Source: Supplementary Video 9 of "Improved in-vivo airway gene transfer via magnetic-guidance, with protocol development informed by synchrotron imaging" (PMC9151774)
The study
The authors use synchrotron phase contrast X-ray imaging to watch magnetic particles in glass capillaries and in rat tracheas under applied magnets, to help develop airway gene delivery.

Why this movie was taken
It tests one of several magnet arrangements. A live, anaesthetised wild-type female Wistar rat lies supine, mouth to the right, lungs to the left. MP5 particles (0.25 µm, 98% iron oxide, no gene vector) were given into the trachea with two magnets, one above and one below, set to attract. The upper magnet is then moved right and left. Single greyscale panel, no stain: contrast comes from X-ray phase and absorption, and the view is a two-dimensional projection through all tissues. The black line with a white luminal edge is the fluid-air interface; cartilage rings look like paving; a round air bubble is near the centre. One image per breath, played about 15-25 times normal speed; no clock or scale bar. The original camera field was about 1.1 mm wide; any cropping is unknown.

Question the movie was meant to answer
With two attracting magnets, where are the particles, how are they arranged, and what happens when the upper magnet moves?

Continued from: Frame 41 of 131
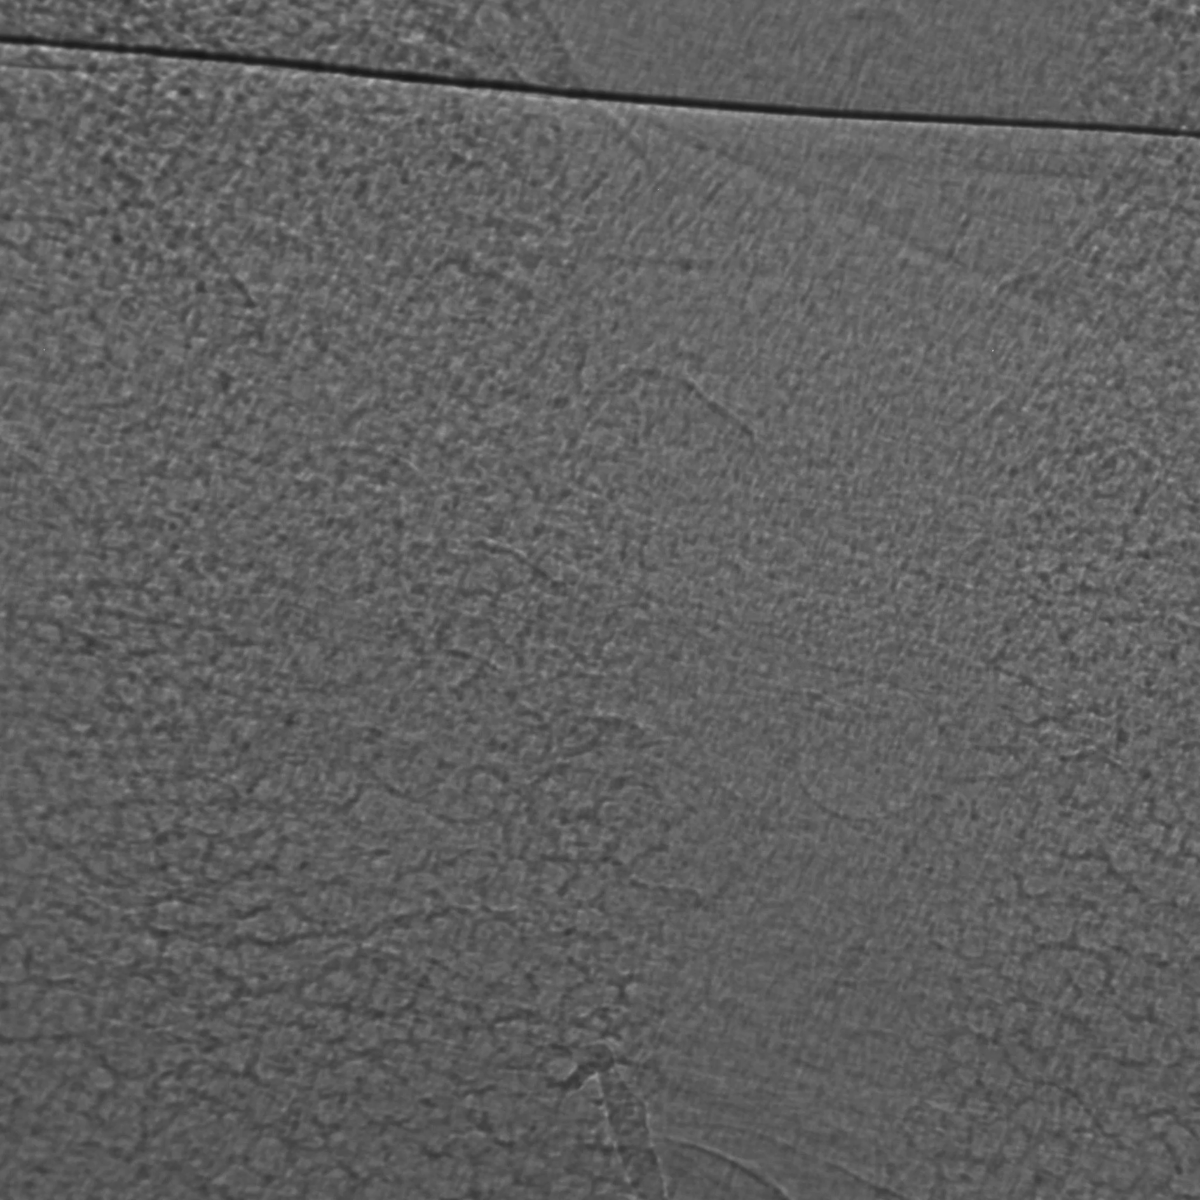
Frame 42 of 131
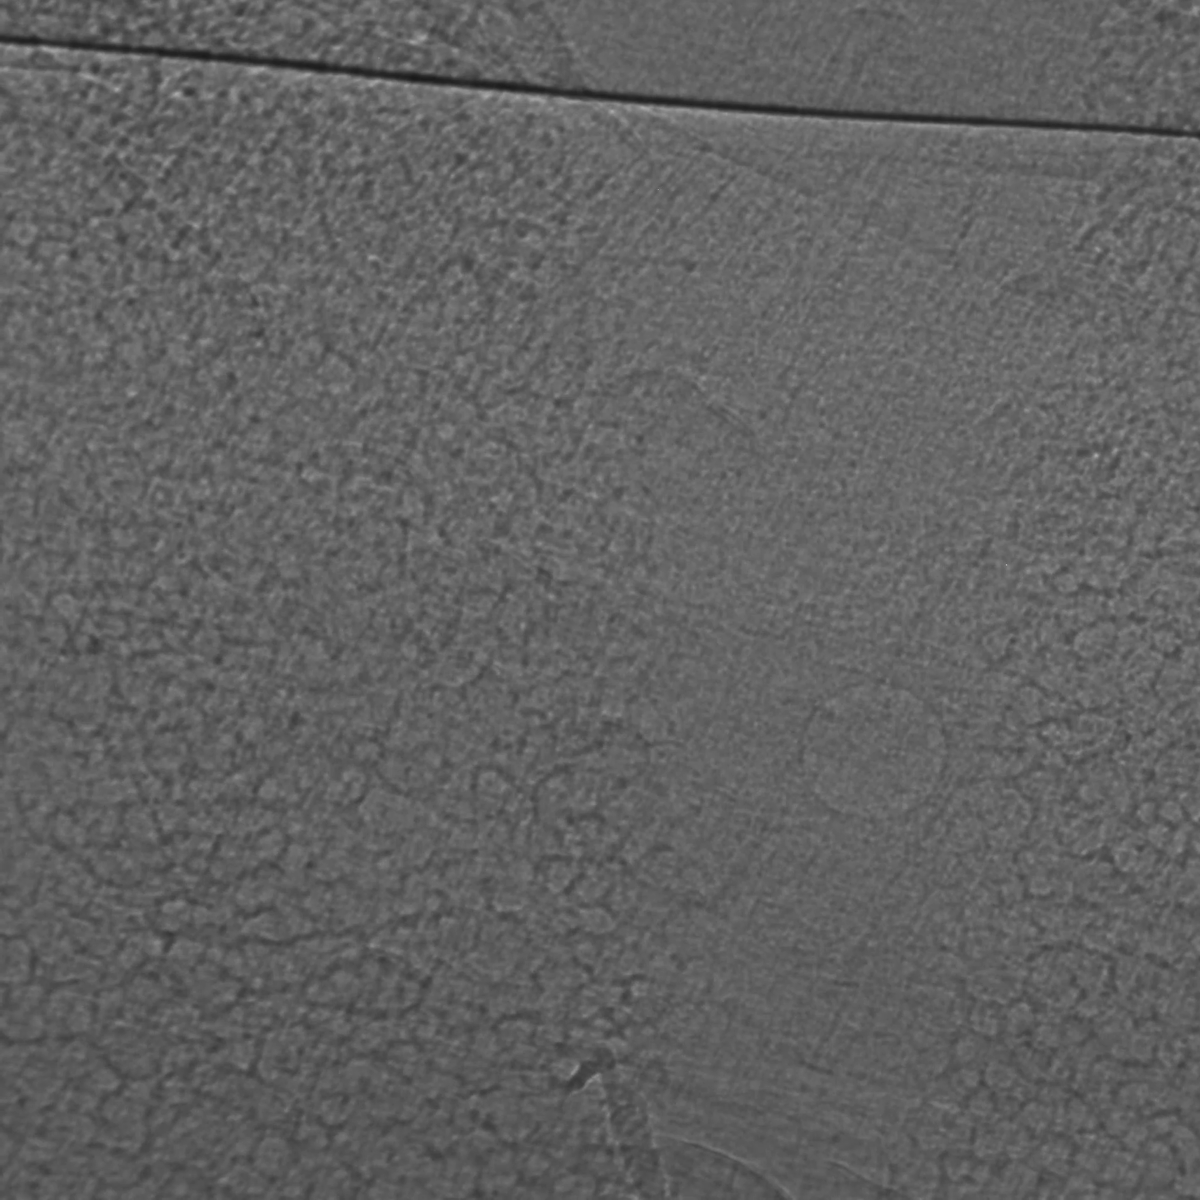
The trachea again makes no lasting change over one breath, and the bubble proves to be intact. Its whole round rim is visible again over the inter-ring tissue, with the dorsal edge almost exactly where the lone arc lay one breath ago. This supports lost contrast rather than bursting or drainage, and any mouthward movement is too small to separate from breathing motion.

The ventral air-fluid boundary and the fixed structure near the dorsal side hold their places, so the airway has returned to nearly the same calibre. The cartilage now shows rounder, more separate paving, probably because the near and far walls overlap differently in projection. The oblique line that sharpened last breath has faded in place, as a wall fold or liquid edge would if its projected contrast varied.

The particle strings beneath the ventral surface are faint but keep the same mouthward lean. With strings and bubble both nearly still, the field is probably steady and little is driving the surface liquid here.

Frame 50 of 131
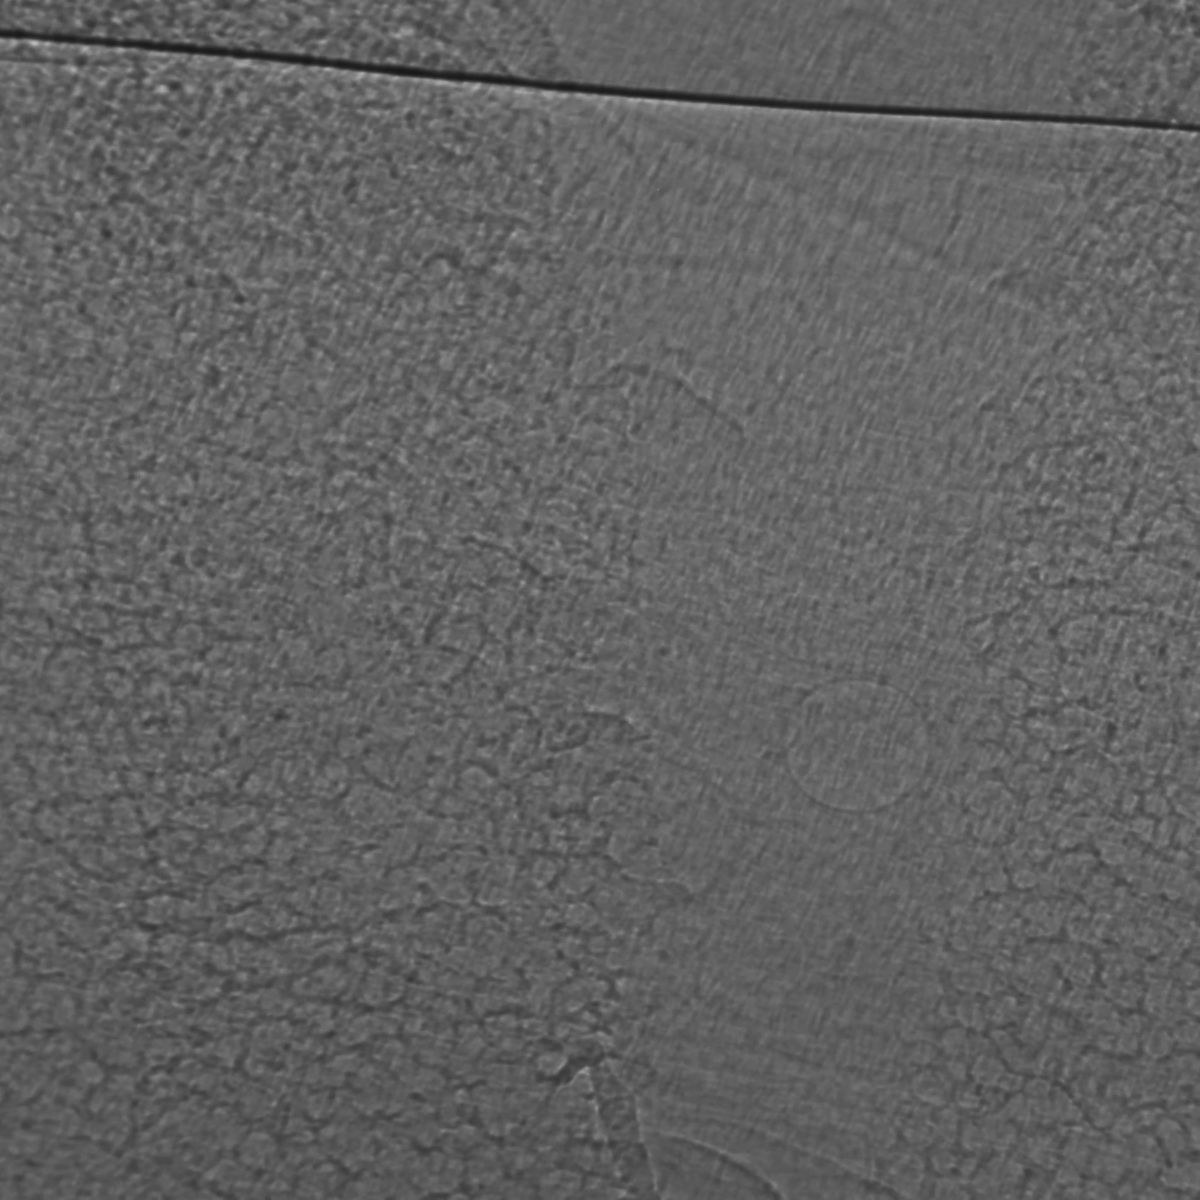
The particle strings keep their mouthward lean for about five breaths and then begin to swing back, easing from about 40 to 28 degrees. The upper magnet has probably started to move toward the lungs, tilting the field the other way.

The bubble's mouthward progress has stalled. It drifts back toward the lungs by about a tenth of its diameter, keeping its size, but the cartilage, the short oblique line and the structure near the dorsal side shift lungward by nearly as much. The trachea has therefore moved almost as a unit, carrying the bubble, while the bubble's own slide along the wall has paused. Patchy ciliary activity, thick mucus or a bubble caught on the surface could each explain the pause; so could the strings having stopped pushing while they stood still.

The ventral boundary rises slightly but stays smooth. The cartilage texture changes early in the interval and then largely persists, as slightly shifted wall overlap would produce.

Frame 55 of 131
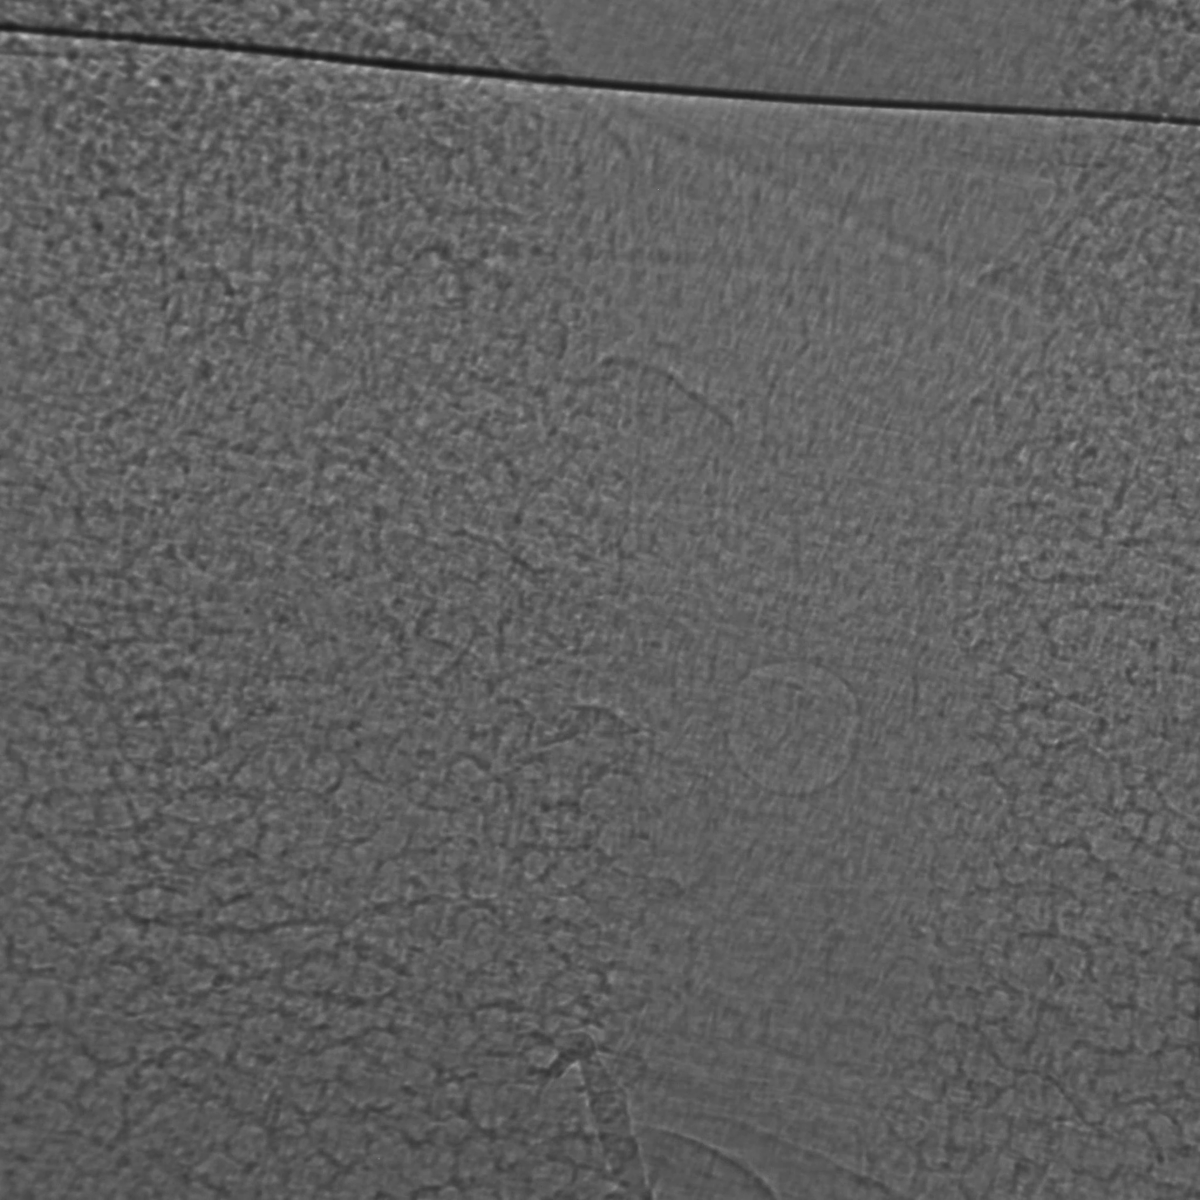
The particle strings swing back to nearly upright, losing almost all of their mouthward lean in five breaths, and the bubble reverses with them. It slides toward the lungs by almost half its diameter, opposite to normal mucociliary transport, and shrinks only slightly. The oblique wall line, the cartilage and the structure near the dorsal side shift lungward far less, so the bubble is moving over the tissue rather than just riding with it.

This weakens ciliary drive as the main cause. The bubble has now moved the same way as the strings' ventral ends in two successive swings, so turning strings probably push it or drag the surrounding liquid. Slight deformation of the airway by the moving magnet could move liquid too, and local ciliary swirling remains possible. The magnet itself is not visible, so its move toward the lungs is inferred from the strings.

The ventral boundary and dorsal structure rise slightly, consistent with a small shift of the trachea. Cartilage texture changes briefly, then largely recovers, as shifting wall overlap would produce.

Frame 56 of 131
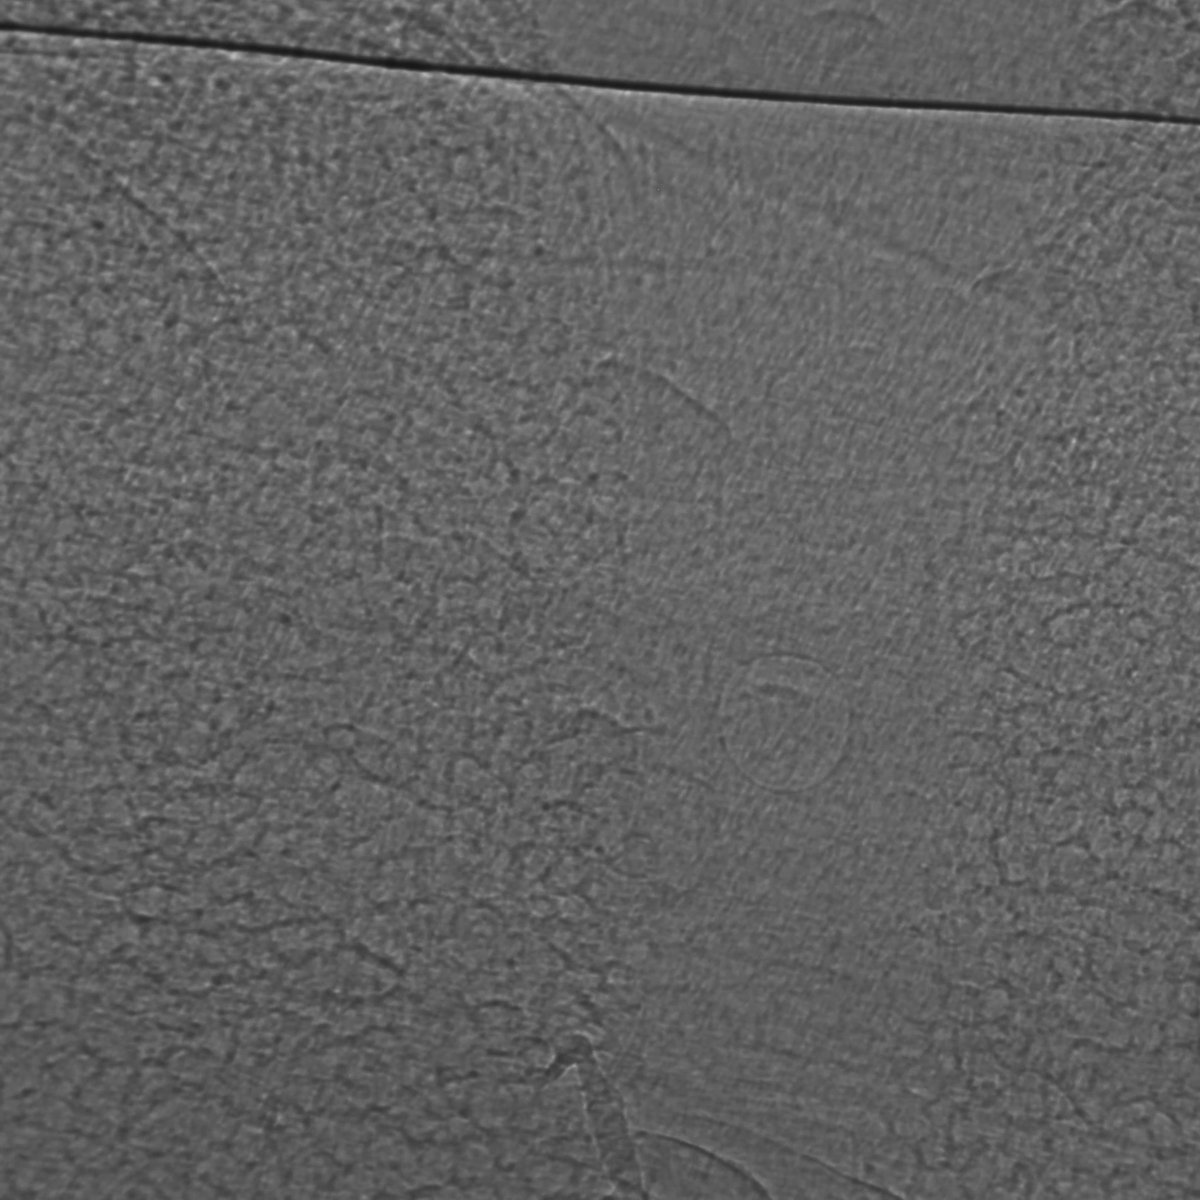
The particle strings cross upright over this breath and begin to lean toward the lungs, by a little under 10 degrees, so the field is still tilting. The bubble keeps edging the same way, but by only about a twentieth of its diameter. The oblique wall line and the structure near the dorsal side shift lungward by less and the cartilage hardly at all, so the sliding continues but is small in this one step.

Across the airway, the bubble rises slightly toward the ventral side while the oblique line sinks slightly, and the ventral boundary barely moves. A slight roll of the trachea about its long axis, with the bubble and that line on opposite side walls, could explain this and the changed cartilage texture on both rings; small movement of the bubble within its liquid is the alternative.

The lines just below the ventral surface sharpen as they turn, while the fixed fold beside them keeps its direction. That difference separates strings from wall.

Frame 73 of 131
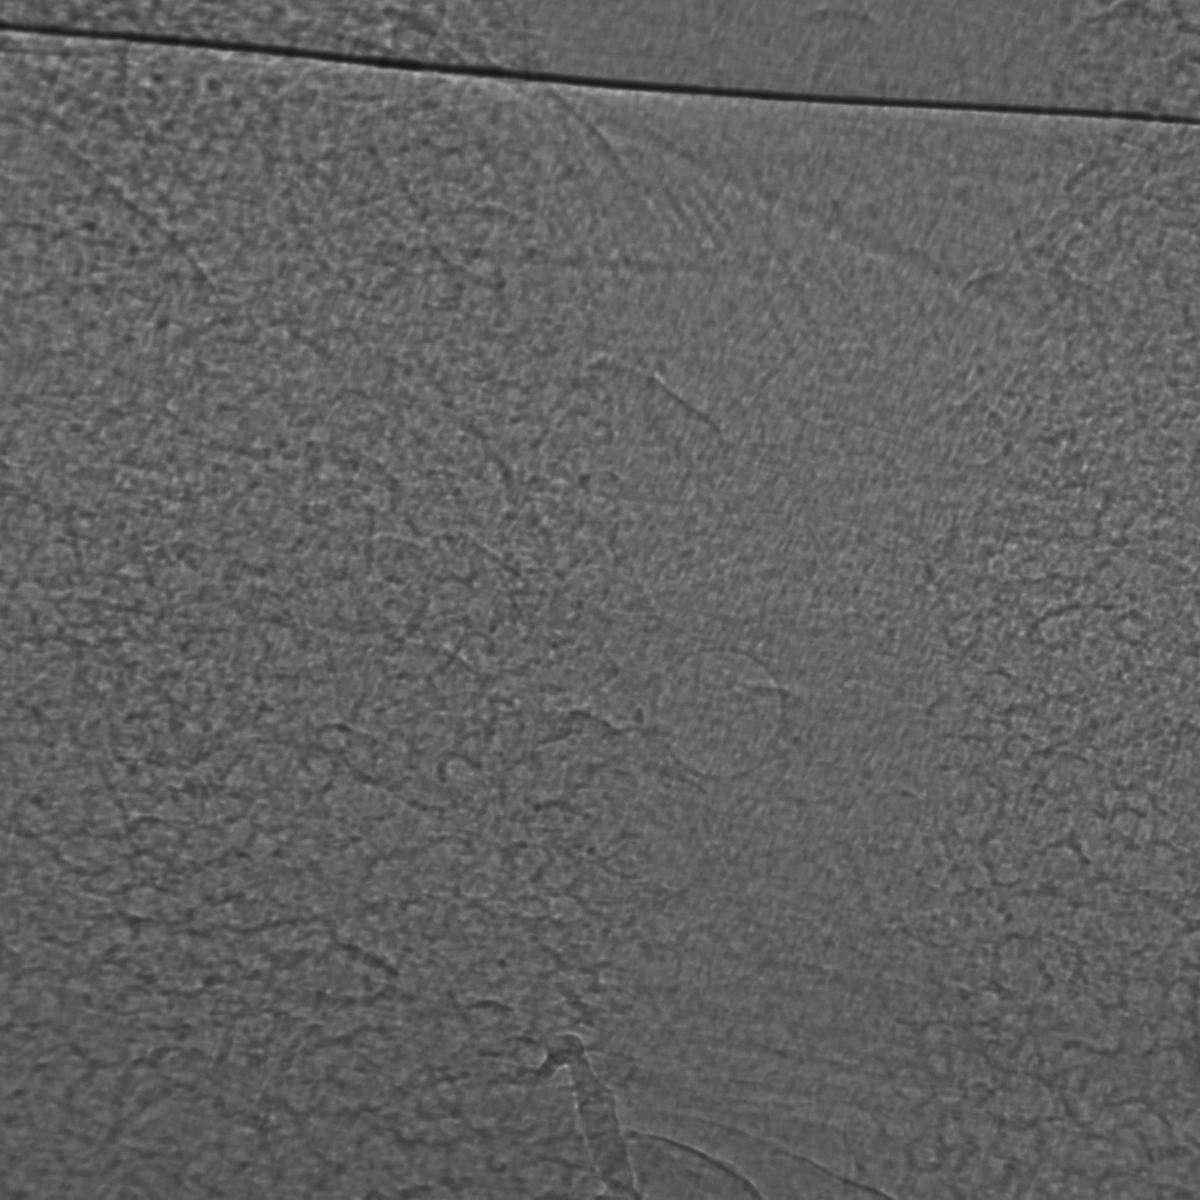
The particle strings complete their swing toward the lungs and stand out clearly beneath the ventral surface. They reach a lungward lean of about 30 degrees within six breaths and hold at 32 to 36 degrees to the end of the interval, nearly the lean they had at the start of the movie. A weaker texture leaning the same way spreads over the inter-ring strip toward the dorsal side, so the strings are widespread. Their return to the same angle shows that the particles have stayed in place and turned, without being swept away. The upper magnet has probably returned to its first position.

The bubble goes on sliding toward the lungs, by about half its diameter, mostly in the first six breaths while the strings are turning and then more slowly. The oblique wall line, cartilage and dorsal structure shift lungward only about an eighth as far, so most of this is sliding over the tissue.

The retreat roughly cancels the earlier mouthward advance. Steady mucociliary transport would not do this; liquid or bubble moved to and fro by the strings fits better. The ventral boundary ends where it began, after a small dorsal excursion around breath 65.

